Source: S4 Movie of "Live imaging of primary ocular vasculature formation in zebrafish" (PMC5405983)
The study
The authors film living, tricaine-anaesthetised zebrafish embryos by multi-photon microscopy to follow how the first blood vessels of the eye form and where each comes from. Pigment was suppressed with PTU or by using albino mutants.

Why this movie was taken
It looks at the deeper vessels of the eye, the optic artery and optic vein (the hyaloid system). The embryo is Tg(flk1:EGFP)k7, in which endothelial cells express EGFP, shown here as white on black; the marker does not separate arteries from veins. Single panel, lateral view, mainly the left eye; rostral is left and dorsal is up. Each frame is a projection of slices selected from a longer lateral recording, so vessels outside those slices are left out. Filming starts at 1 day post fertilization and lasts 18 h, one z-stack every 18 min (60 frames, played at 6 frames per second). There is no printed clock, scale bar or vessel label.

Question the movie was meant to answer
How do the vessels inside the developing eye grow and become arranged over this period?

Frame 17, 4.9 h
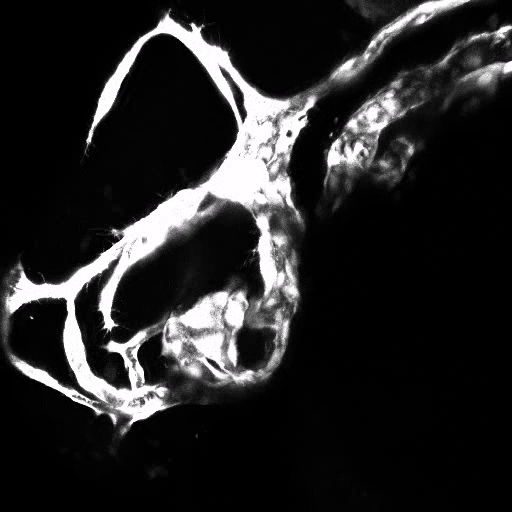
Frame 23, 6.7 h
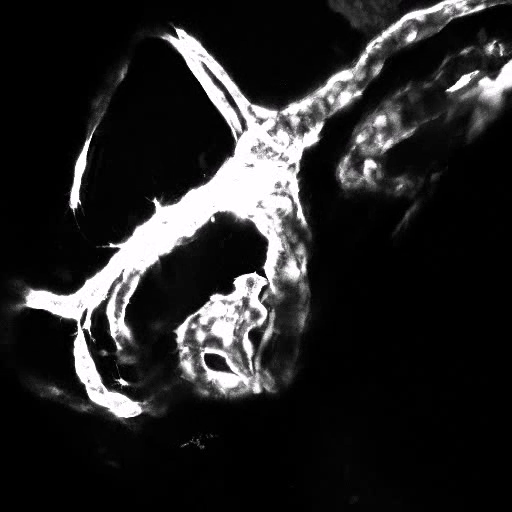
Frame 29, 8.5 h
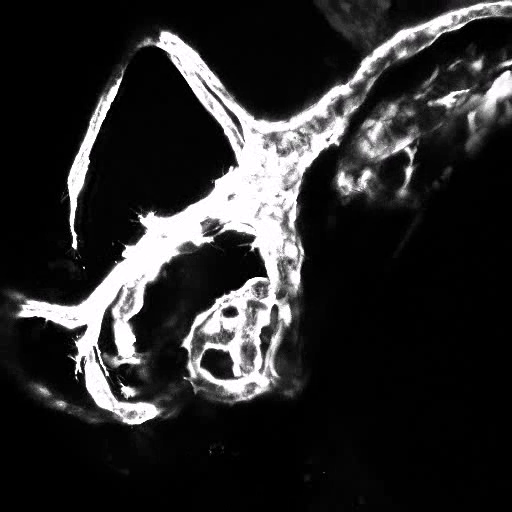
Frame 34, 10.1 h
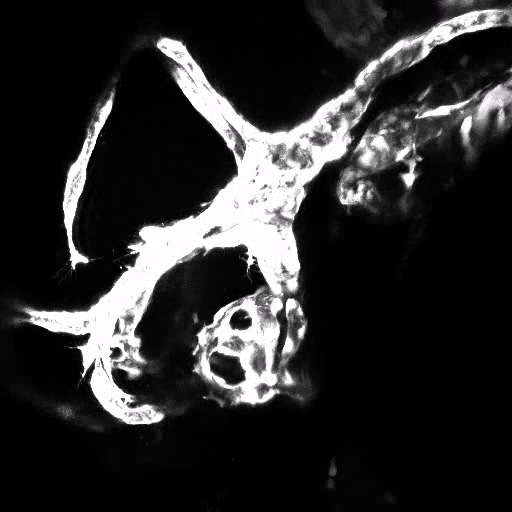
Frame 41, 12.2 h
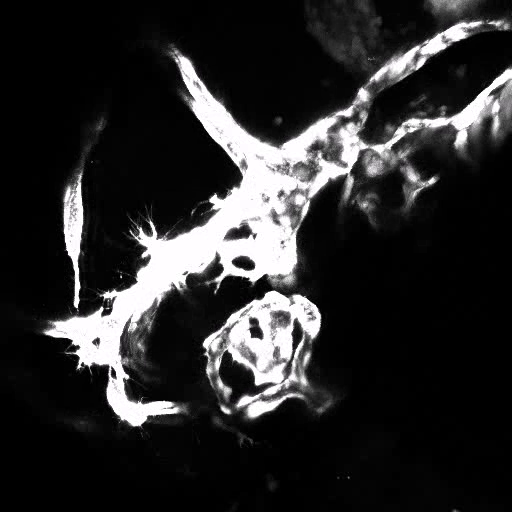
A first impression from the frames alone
Hyaloid loops appear by holes opening within an endothelial mass, not by visible sprouts closing a loop. Frames: the cluster is nearly solid at 4.0 h; a ventral slit at about 4.9-5.5 h becomes an oval hole by 6.7-7.0 h, and a small round dorsal hole at about 7.6-7.9 h widens to 9.2-9.8 h, leaving smooth-edged bars. No filopodia-led sprout is seen bridging the space before either hole. Elsewhere in the same movie loops do form by bridging processes (dorsal plexus, 11-12 h). Inference: two loop-forming modes may coexist, with the hyaloid using perforation or splitting of a sheet. A projection could hide sprouts that enclose a space at one depth.

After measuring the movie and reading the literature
Eye vessel gaps: probably an artery–vein seam
In one fish embryo, two gaps open inside a cluster of blood-vessel cells behind the lens, but the larger probably opens where a vein sprout had come to lie against the artery, and only the small upper gap could be a true hole in a solid mass.

The hyaloid vessels spread behind the lens as a compact cluster in which single cells are hard to see. The first reader saw two gaps open in it and proposed that the loops arise by perforation, not by sprouting. The decisive tests, single slices with a junction label and an artery/vein marker, cannot be run on this projection, so mechanism is untested throughout and everything rests on one embryo.

The gaps are real. The ventral one is a dark line at 4.6 h, almost closes at frames 18-19, then grows from 32 px (frame 20) to 859 px (frame 32). The dorsal one starts as a dim spot at 7.0 h, reaches 380 px at frame 33, then shrinks and reappears. Both floors fall to about the level outside the cluster, so they are gaps between vessels rather than lumens.

The cluster was not one uniform mass. For nearly two hours before the ventral slit, a stream with protrusions lies along the rostro-ventral edge, set off by a notch and a dim band. The authors identify a rostral sprout of the optic vein there and draw the gap between vein and artery. Photoconversion in another study shows venous peripheral and arterial central hyaloid vessels joining. I infer that sprout and artery lay together and later parted. Against this, my profile shows a single bright band before the slit and two lips only afterwards, and a second dim patch lies beside the slit; the double wall was never resolved. I put the seam at about 0.65.

Of three gaps in the cluster, one, the caudal, is closed by a visible strand, free-ended at frames 23-24 and joined by frames 26-28 (by eye). The broad claim that hyaloid loops do not form by visible sprouts therefore fails, and so does the contrast of two modes.

The dorsal gap is left open. The authors draw it inside the artery. No sprout is seen crossing the place, but it starts only about 5-9 px from a free edge with spiky processes, 58% of local pixels are clipped, and the slices appear to change near frame 21. Perforation, enclosure and unmasking cannot be separated.

In the one other embryo where it could be looked for, S5, a hole looks enclosed from open space and then vanishes, at 35 min sampling: 0 of 1. S3 is the same recording and S2 cannot test it.

Meshes that form by sprouting and then widen are known from the zebrafish caudal vein plexus. What is left as new is one small hole of unknown origin.

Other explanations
1) Perforation or splitting of one endothelial sheet. Ventral hole about 0.2: one bright band splitting in two is also what this would look like; against it, the pre-existing stream and OA/OV drawing. Dorsal hole about 0.3: no sprout seen crossing the place beforehand. 2) Dorsal hole enclosed by fine edge processes, about 0.35: the spot starts about 5-9 px inside the free edge, with spiky processes there at frames 24-26; against, no process is seen to close round it and the rim is clipped. 3) Change of depth, slices or clipping unmasks an existing gap. Dorsal about 0.25: slice change near frame 21, 58% clipping, later shrinkage and reappearance; against, steady growth frames 28-33. Ventral about 0.1: near-closure at frames 18-19; against, it precedes the slice change and shows in S3. 4) Lumens, about 0.05: against, hole floors reach outside level while grey patches keep about 70-96. 5) Intussusceptive pillar, about 0.05: no perfused vessel or pillar shown.

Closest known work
Nearest opened: PMC5405983 (source, opened): same movie; plots the gaps and names the rostral and caudal OV sprouts; does not discuss how the gaps open. PMC4406013 (opened, passages): photoconversion (n = 8/8) and time-lapse show peripheral hyaloid vessels come from the vein and connect to central arterial ones between about 33 and 40 hpf; same grow-and-join logic; no gap opening in the passages read. PMC10706262 (opened, passages): zebrafish caudal vein plexus meshes form mainly by sprouting and 39 of 62 enlarge by over 50%; pillars arise by sprouting, lumen expansion or folds; same widening meshes, different bed. PMC2169232 (opened, passages): hyaloid anatomy and morphants with cells clustered on the lens; no live hole formation in passages read. PMC6026200 and PMC3795766 not opened (abstract openings only). Left as new: only the unresolved origin of one small dorsal hole.

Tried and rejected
S2 as a second embryo for hyaloid holes: rejected when Fig 4 showed the ball is PMBC. S3 as an independent repeat: rejected, same recording. Perpendicular profile to show a double wall before the slit opened: did not resolve one. Automatic tracking of the caudal tip: failed, jumped to neighbouring bright structures. Threshold areas in S5: fragmented by dim tissue, so judged by eye. Lumen reading: rejected on hole floor intensity.

